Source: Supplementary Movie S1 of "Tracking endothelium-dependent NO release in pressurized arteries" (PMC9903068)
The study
The authors test two fluorescent dyes that bind nitric oxide (NO) irreversibly, Cu2FL2E and DAR-4M AM, in cell-free chambers and in isolated, living rat mesenteric arteries.

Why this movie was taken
It tests Cu2FL2E (2.5 µM, loaded from outside) in an artery held at 70 mmHg and about 37°C, with nifedipine to limit movement. Alexa Fluor 633 hydrazide (AF) labels elastin and serves as a reference for movement. Left: a cross-section diagram marking the imaged slab, smooth muscle cells (SMCs), endothelial cells (ECs) and a hole in the internal elastic lamina (IEL). Right, top to bottom: merge, Cu2FL2E (grey), AF (orange-red). Each image is the average of a 13.5 µm confocal z-stack; field 351 µm (x) by 153 µm (y). The printed counter runs from frame 0 to 45, 2 min per frame (90 min). Acetylcholine (1 µM, acts on the endothelium) is added at frame 15 and the NO donor SNAP (10 µM) at frame 30.

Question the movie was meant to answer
How, if at all, does the signal in each channel change over the recording, and does any change relate to the additions?

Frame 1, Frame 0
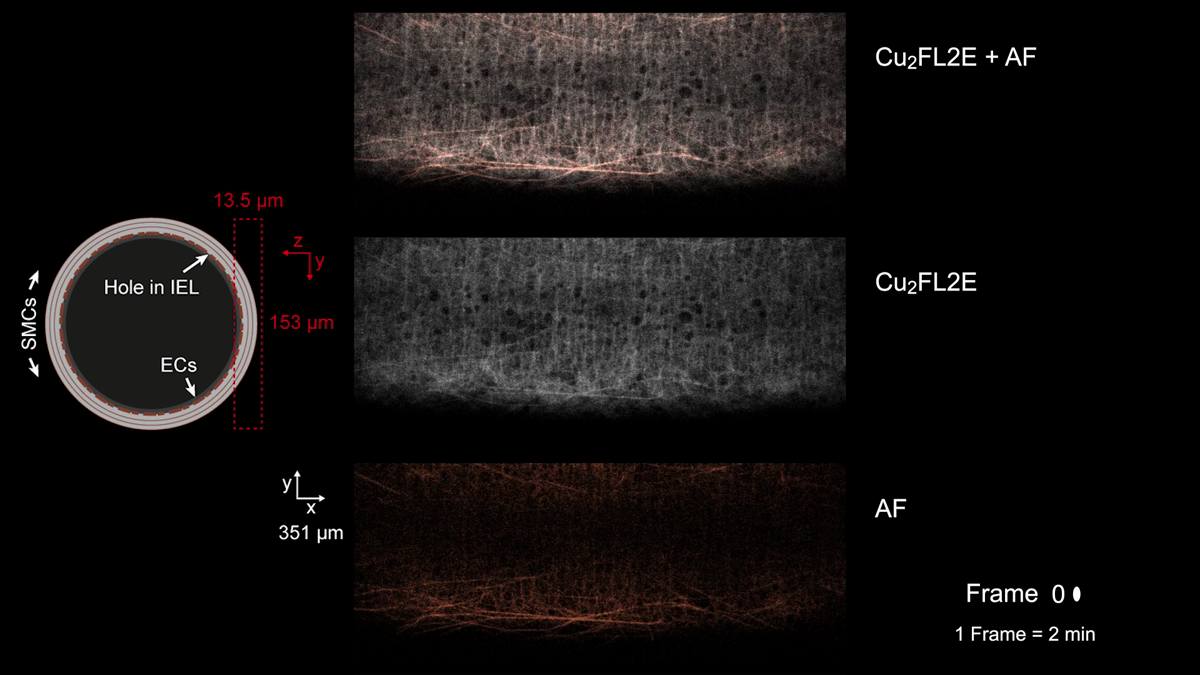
The wall of a small resistance artery is seen almost face-on, pressurized and already in nifedipine, before acetylcholine or SNAP. From outside inward it has adventitial elastic fibres, smooth muscle cells wrapped around the circumference, the internal elastic lamina (IEL) and the endothelium. In arteries like this, acetylcholine raises endothelial Ca2+ through muscarinic receptors and activates eNOS. NO then diffuses into smooth muscle, where cGMP promotes relaxation. Acetylcholine will test whether the dye detects this endothelial NO, and SNAP will supply NO directly. Because Cu2FL2E binds NO irreversibly, a true NO signal should accumulate and not fall back unless it bleaches or leaks.

The wall already gives a Cu2FL2E-channel signal at frame 0, so this baseline cannot be credited to either addition. It could come from elastin autofluorescence, background dye fluorescence or basal NO. Elastin probably contributes, because this channel also shows some of the long axial fibres labelled by AF near the vessel's edge; in unstimulated mouse carotid, too, elastin was visible while endothelial and muscle cells were not (PMC3781046). The dark round spots, up to roughly 10 µm across, fit holes in the IEL, where elastin is missing. Fine circumferential striations follow the expected smooth muscle direction, but individual cells do not stand out. AF is strongest in the fibre meshwork toward the vessel's sides and weak over the middle, giving fixed landmarks for judging movement.

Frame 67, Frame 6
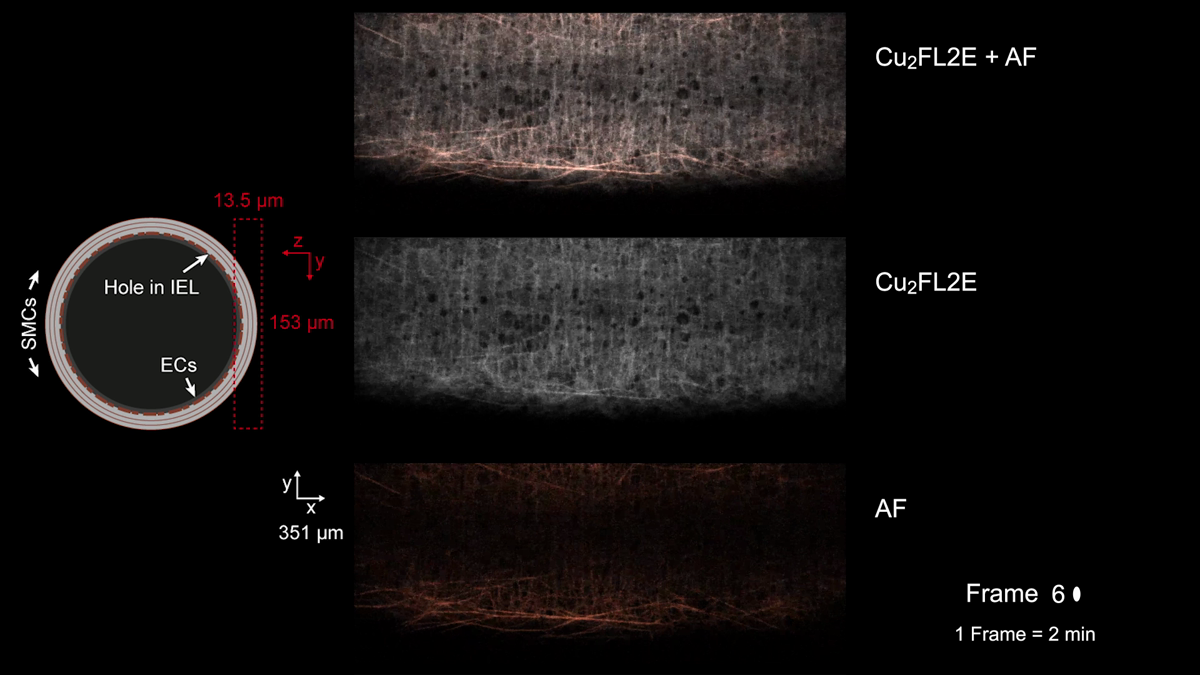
The artery is in its pre-drug baseline, and the wall's Cu2FL2E-channel signal is beginning to creep up, by about 6% in 12 minutes. No drug has been added, so neither acetylcholine nor SNAP can be the cause. The gain is largest over the middle of the wall and absent along the adventitial fibres. Slow dye entry, basal NO being trapped, or a small change in the depth sampled could each produce it.

A depth change is likely to contribute. The IEL holes keep their arrangement but shift by up to about 2 µm, look less dark against the lamina around them, and the wall's outer margin draws in slightly. These movements are too small and uneven to read as constriction or dilation, as expected at constant pressure with nifedipine blocking L-type Ca2+ channels. The AF-labelled elastin meshwork dims by about 5 to 10% while its main fibres keep their layout. Elastin turns over far too slowly to be lost in minutes, so this is probably photobleaching or focal drift, and later AF fading should not be read as a drug effect.

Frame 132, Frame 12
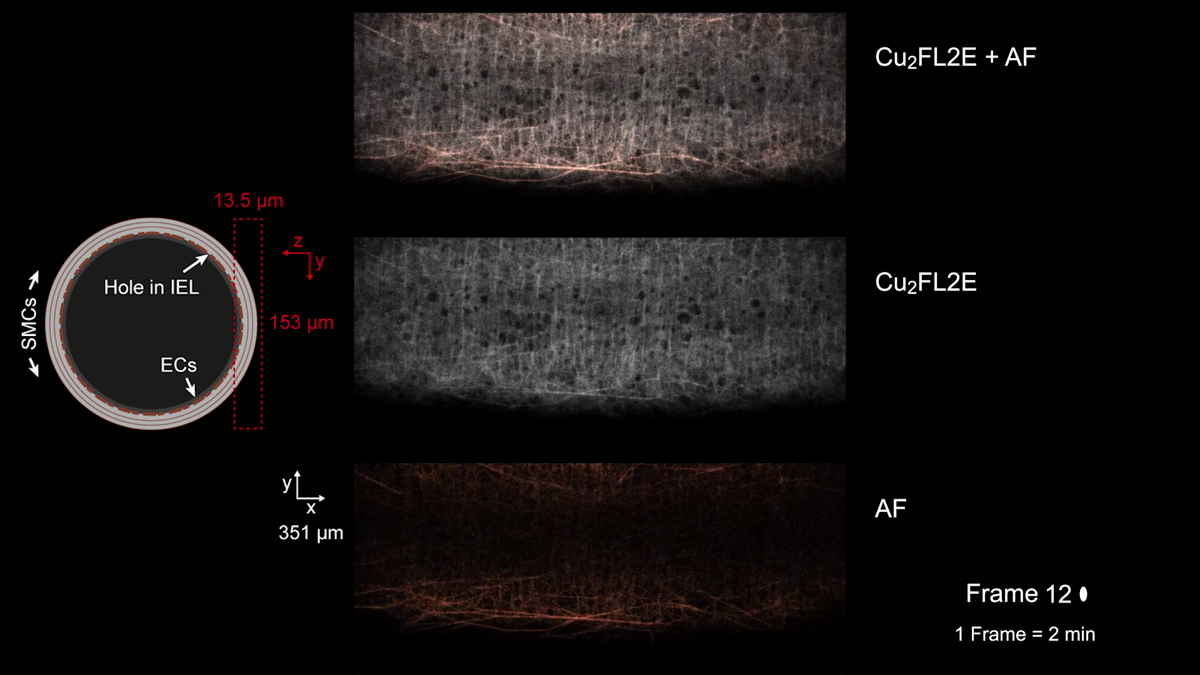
The artery is still untreated, 24 minutes in and 6 minutes short of acetylcholine, yet the wall's Cu2FL2E signal has kept climbing and is now about 16% above the start. The climb is diffuse across the wall, with no cell or hole lighting up on its own. A sloping baseline changes how the test must be read: a response to acetylcholine has to appear as a steeper slope after frame 15, because brightening alone is already under way.

Basal NO capture could give this slope, but so could dye still entering the wall. Part of it is probably a change in the depth sampled. The AF signal reaches a low near frame 9, about 10% down, and then partly recovers by frame 12, which bleaching alone cannot do. AF has also gained over the middle of the wall relative to the side meshwork, and the outer margin has drawn in a little, as expected if the slab samples a slightly shallower part of the curved wall. The IEL holes keep their arrangement, so the smooth muscle is not visibly changing tone.

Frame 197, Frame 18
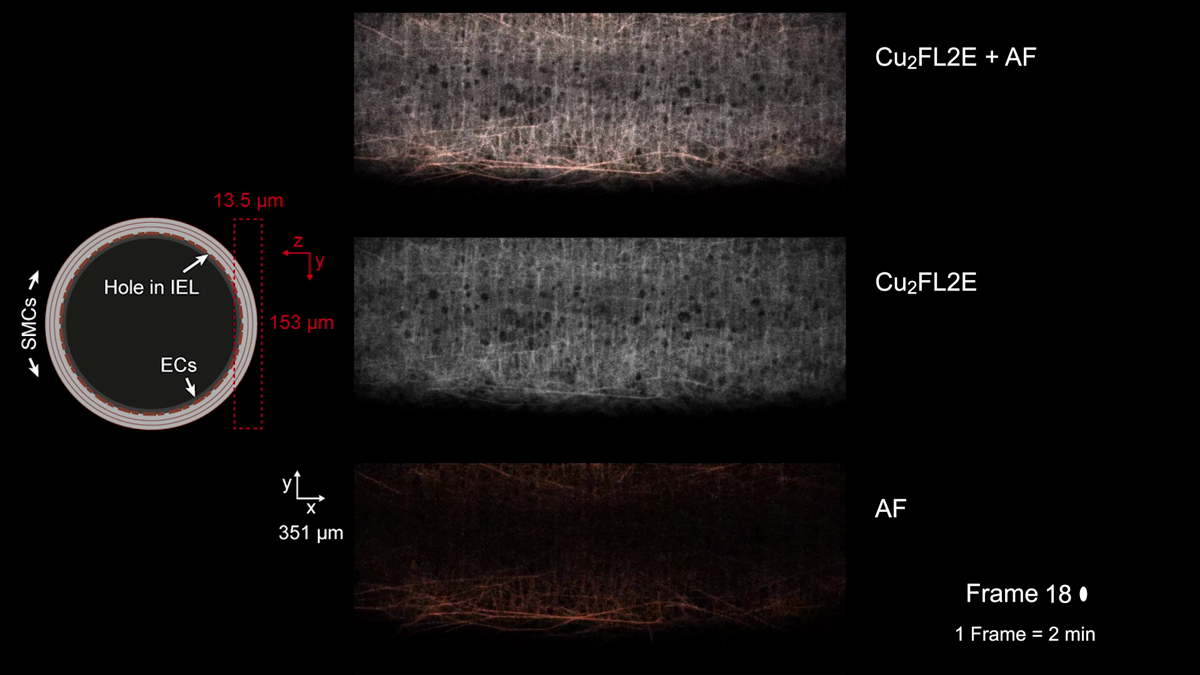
The artery has now had acetylcholine for about 6 minutes, and the wall's Cu2FL2E signal continues its earlier climb, from about 16% to 28% above the start, without a step at frame 15. The slope, near 1% of the starting signal per minute, is only slightly above the pre-drug one and within the scatter between frames, so a small acetylcholine effect is neither shown nor excluded. In mouse carotid, Cu2FL2E at 20 µM rose in endothelial cells within 2.5 minutes of acetylcholine, although more slowly and weakly without preconstriction (PMC3781046). Here the dye is at 2.5 µM and the artery is not preconstricted. No focal signal appears at the IEL holes, where endothelial projections can reach the smooth muscle in other arteries. The endothelium may be releasing too little NO for the dye to register, the dye may react poorly in this tissue, or the endothelium may not be responding; the movie cannot yet separate these.

The wall slips back by about 1 µm at frames 13 to 14, just before the drug, and then holds still, so the IEL holes and AF-labelled fibres stay in register after acetylcholine and the wall has not visibly dilated. That does not rule out NO release, because nifedipine probably leaves the smooth muscle with little tone to lose.

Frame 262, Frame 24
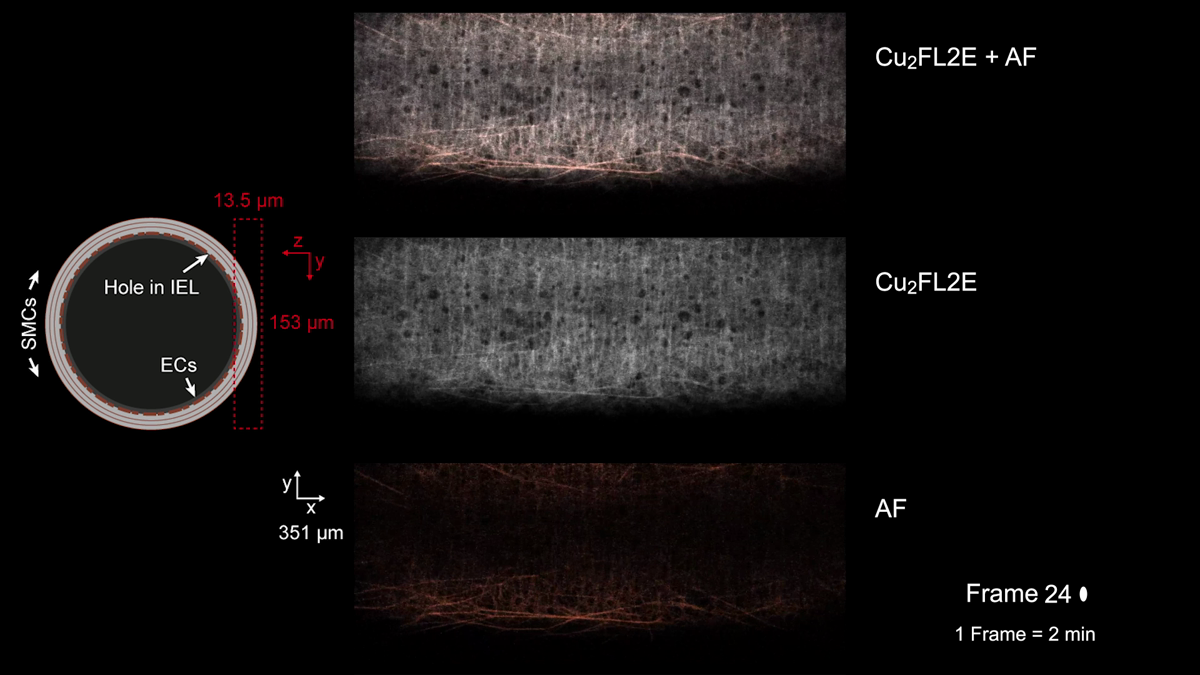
The artery has now been in acetylcholine for about 18 minutes, and the wall's Cu2FL2E signal has climbed steadily to about 40% above its starting level. This is a clear rise, but it continues a trend that began before the drug and shows no sharp turn. The holes and the outer margin are now stable to within a fraction of a micrometre, so the continued climb is no longer easily explained by a change in the depth sampled; dye or its fluorescent product is probably accumulating. Endothelial NO may be part of it, but without a NO synthase blocker it cannot be told from basal NO or slow dye entry. SNAP should help, because it bypasses eNOS and ought to steepen the slope if the dye reports NO here.

The IEL holes gain signal too, and slightly faster in proportion than the lamina around them, so they look less dark. This fits a diffuse signal added across the wall, with some of it above or below the holes, more than product confined to elastin or to single cells. The holes and AF-labelled axial fibres keep their layout, showing no visible dilation.

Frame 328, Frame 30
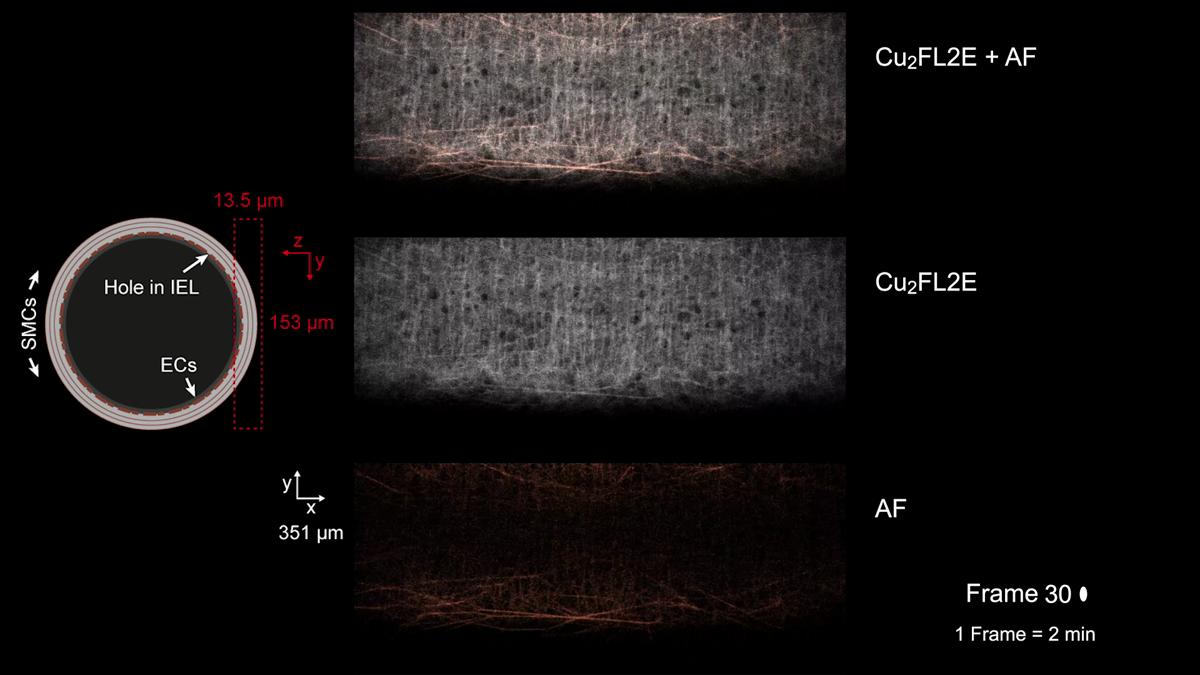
The artery finishes its 30 minutes in acetylcholine with the wall's Cu2FL2E signal still climbing, to about 49% above the start at frame 29. The slope stays close to its earlier values, apart from a one-frame dip in both channels at frame 27, which probably reflects focus or illumination. The endothelium therefore leaves no distinct signature of its own on a rise that began before the drug.

At frame 30, when SNAP is added, the picture changes in one step: the grain coarsens, the holes lose some contrast, the striations look sharper and AF falls. The unlabelled grey of the Cu2FL2E panel also takes on a faint false tint in this same frame, so the movie's encoding changes here and much of the step is not tissue. The Cu2FL2E signal dips by about 4% at that moment, the opposite of captured NO. The holes and main fibres move by less than about 0.2 µm, so dilation is not evident and the wall has hardly moved in its own plane; a small focal disturbance may add to the step. SNAP's effect must be judged from the slope beyond it.

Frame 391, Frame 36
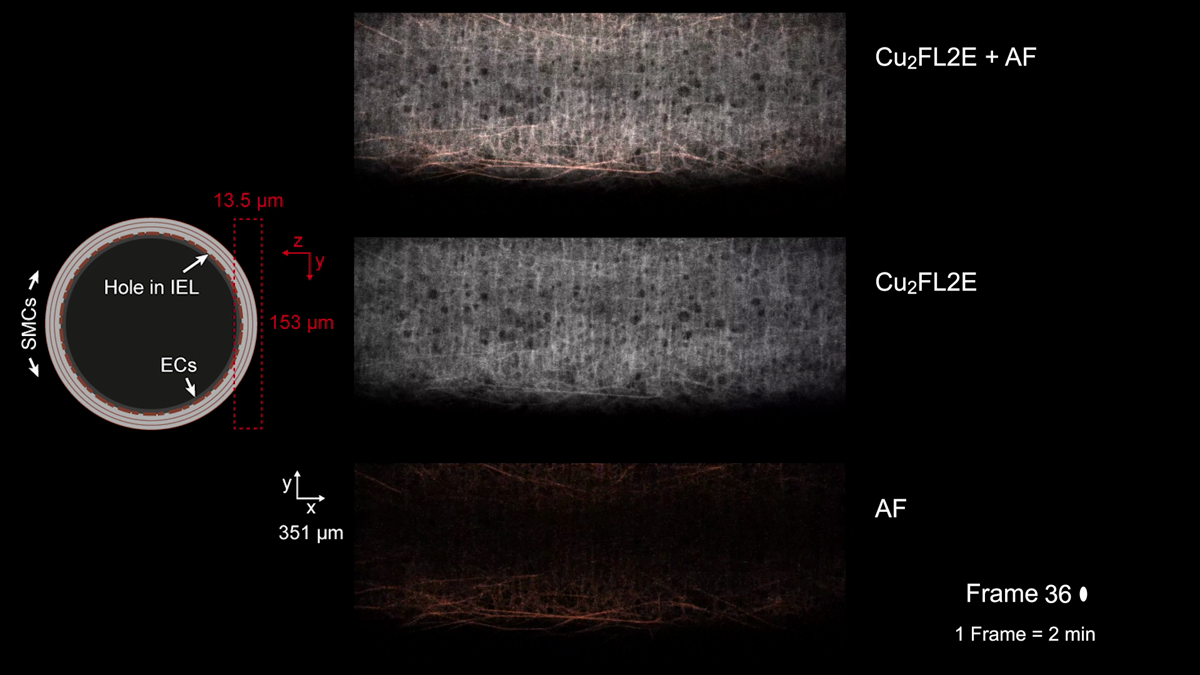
The artery has now been exposed to SNAP for about 12 minutes, and the wall's Cu2FL2E signal goes on rising, to about 57% above the start, but no faster than before the donor. It regains its earlier level at frame 31, nearly levels for several frames, then rises again at frame 36. SNAP releases NO without eNOS, so a silent endothelium alone no longer explains the missing response. The likelier weak link is now the dye: too little may enter or stay in the cells, or it may react poorly with NO here. NO delivery from SNAP is not checked in this movie, so too little release remains possible.

The IEL holes regain part of their contrast from frame 31 as the coarse grain of frame 30 fades, so that brief softening was not trapped NO product. Cells spanning the holes do not light up separately from the rest of the wall. AF falls to its lowest level near frame 32, about 30% below the start, and then partly recovers; because this begins with the frame-30 change in picture encoding, it should not be credited to SNAP. The holes and AF-labelled fibres keep their spacing, so the wall shows no clear dilation, as expected if nifedipine has already removed most tone.

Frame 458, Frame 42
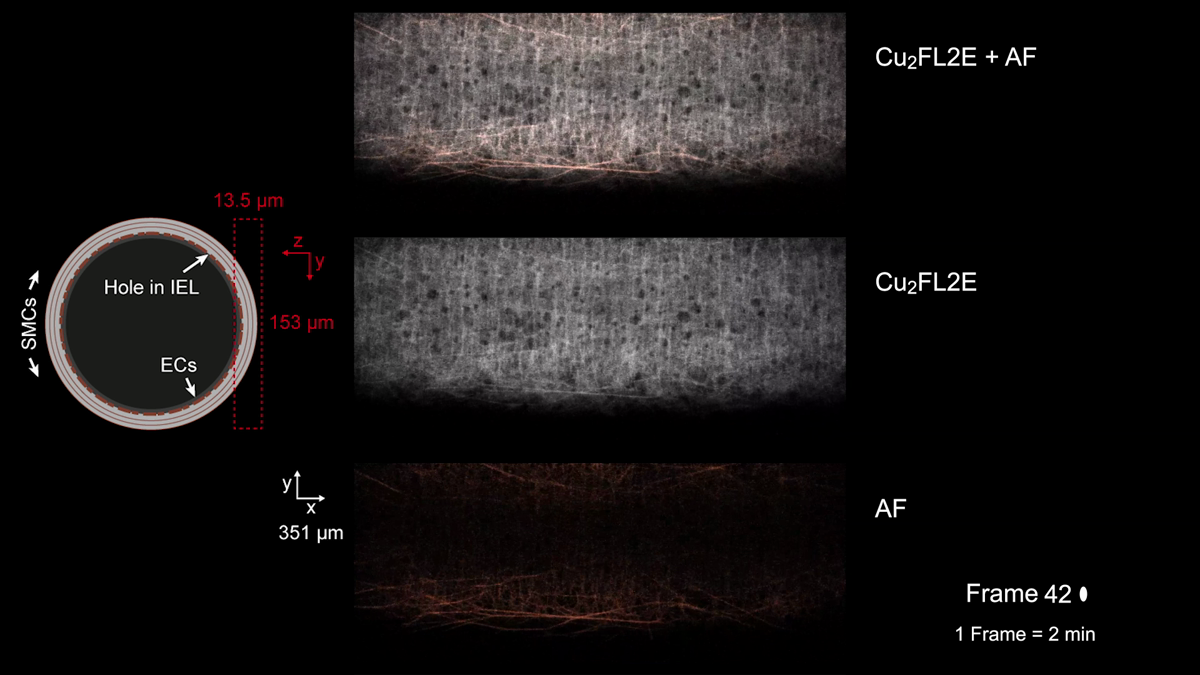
The artery has now spent about 24 minutes with SNAP, and the wall's Cu2FL2E signal has reached about 66% above its start by the same gradual climb. An irreversible trap should turn a steady NO supply into a steeper rise, so the unchanged pace over twice the exposure makes a merely slow response less likely. Poor dye loading, retention or reactivity in this tissue remains the leading guess, with weak NO delivery by SNAP as the main alternative. The dye signal is still growing, which argues against a background that was fixed before recording began.

The IEL holes stay darker than the lamina around them but brighten along with it, and in proportion a little more, so by frame 42 they look slightly softer. A diffuse signal spreading over the wall explains this better than NO product appearing in the cells at the holes. The holes and AF-labelled axial fibres keep their spacing, so SNAP has produced no visible dilation, and the AF signal shows no lasting trend of its own in this interval.

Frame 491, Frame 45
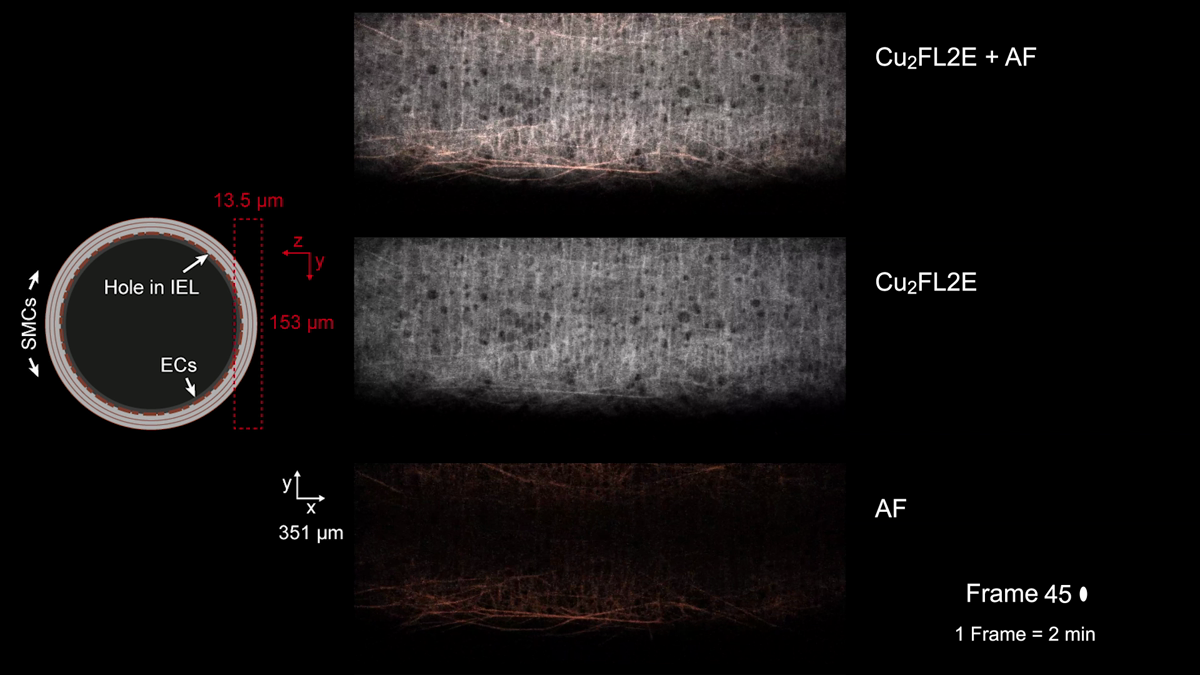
The artery ends the recording after 30 minutes in SNAP with the wall's Cu2FL2E signal about 76% above its starting level and still rising. The last 6 minutes add about 10 percentage points, which is within the range of earlier short stretches and is not tied to an addition. The IEL holes continue to brighten together with the lamina around them, so they lose contrast gradually, and no separate cell signal appears at them. The holes and AF-labelled axial fibres keep their spacing, so the smooth muscle shows no visible change in tone.

Across 90 minutes, Cu2FL2E roughly doubles over the middle of the wall but hardly changes along the adventitial fibres. It climbs before acetylcholine, during it and after SNAP, with no sharp turn at either addition. Elastin autofluorescence can explain the starting pattern but not such growth, so slow dye accumulation, slow background activation or basal NO capture is needed. The absent SNAP response suggests that Cu2FL2E, loaded from outside, reports NO poorly in this wall. This does not show that the endothelium made no NO: a small change of slope could be hidden in the trend, and SNAP delivery was not verified here.

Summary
In a resistance artery, acetylcholine raises endothelial Ca2+ and activates eNOS. NO then crosses the holey IEL to relax smooth muscle, while SNAP supplies NO without eNOS. Cu2FL2E should sum captured NO irreversibly.

Here the wall stayed mechanically quiet for 90 minutes. After a drift of up to about 2 µm during the baseline, IEL holes and elastic fibres kept their spacing through acetylcholine (30–60 min) and SNAP (60–90 min). No dilation is evident, probably because nifedipine and the lack of added constrictor leave little tone.

The wall's Cu2FL2E signal rose steadily: about 16% above the start at frame 12, 49% at frame 29 and 76% at frame 45. The rise roughly doubled the signal over the middle of the wall, included the IEL holes, and was nearly absent along the adventitial fibres. A change in sampled depth may contribute before frame 15, but the wall was stable afterwards. AF fell by roughly a quarter, with part of the drop at frames 30–32, then stayed level. Bleaching would lower AF but cannot raise Cu2FL2E. Slow dye accumulation, background activation or basal NO capture could. The frame-30 step coincides with a change in the movie's encoding, so much of it is not tissue.

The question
Cu2FL2E rises slowly and AF falls, and neither trend is clearly caused by acetylcholine or SNAP. The Cu2FL2E rise precedes both drugs, at about 0.7% of the starting signal per minute, and continues near 1% per minute during acetylcholine and SNAP. The slight steepening has no sharp turn at frame 15 or 30 and is comparable to the scatter, so a small acetylcholine contribution cannot be excluded. AF dimming also starts before the drugs (by frame 6), and its drop at frame 30 is confounded by the encoding change.

The movie shows that any drug-linked response is small compared with the steady climb. It does not show that the endothelium made no NO. In the companion DAR-4M movie, the dye signal grew about sixfold over its baseline, mostly after frame 30, so a strong rise can be recorded in this kind of preparation; that movie does not mark its additions, so the match to SNAP is an inference. Poor NO reporting by Cu2FL2E is therefore the leading explanation, although SNAP delivery is unverified here. In mouse carotid, 20 µM Cu2FL2E did report acetylcholine in endothelial cells (PMC3781046), so the low dose (2.5 µM), loading route or vessel may matter.

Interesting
1. The Cu2FL2E pattern follows AF-labelled elastin closely, including the IEL holes, but most of its growth is diffuse. Elastin autofluorescence can set the starting pattern but not the rise. Confidence is high for both patterns, low for the source of the rise. Imaging the same artery before loading, without drugs, and with a NO synthase blocker would separate autofluorescence, dye entry and basal NO.

2. The holes vary in size, up to about 10 µm, and are unevenly spaced, with a cluster near mid-wall. In other resistance arteries, some holes house endothelial projections contacting smooth muscle (PMC3554626), so this could make signalling patchy. Confidence is high for the pattern, low for function. Connexin and eNOS staining with local Ca2+ imaging could test it.

3. Fine circumferential striations in Cu2FL2E have matching counterparts in AF, so many may be elastin between or beneath smooth muscle cells and not the cells themselves. Bleed-through of Cu2FL2E into AF is unlikely, because AF does not rise as Cu2FL2E climbs. Confidence is moderate. Unprojected z-planes with a smooth muscle actin or membrane label would show which layer they occupy.

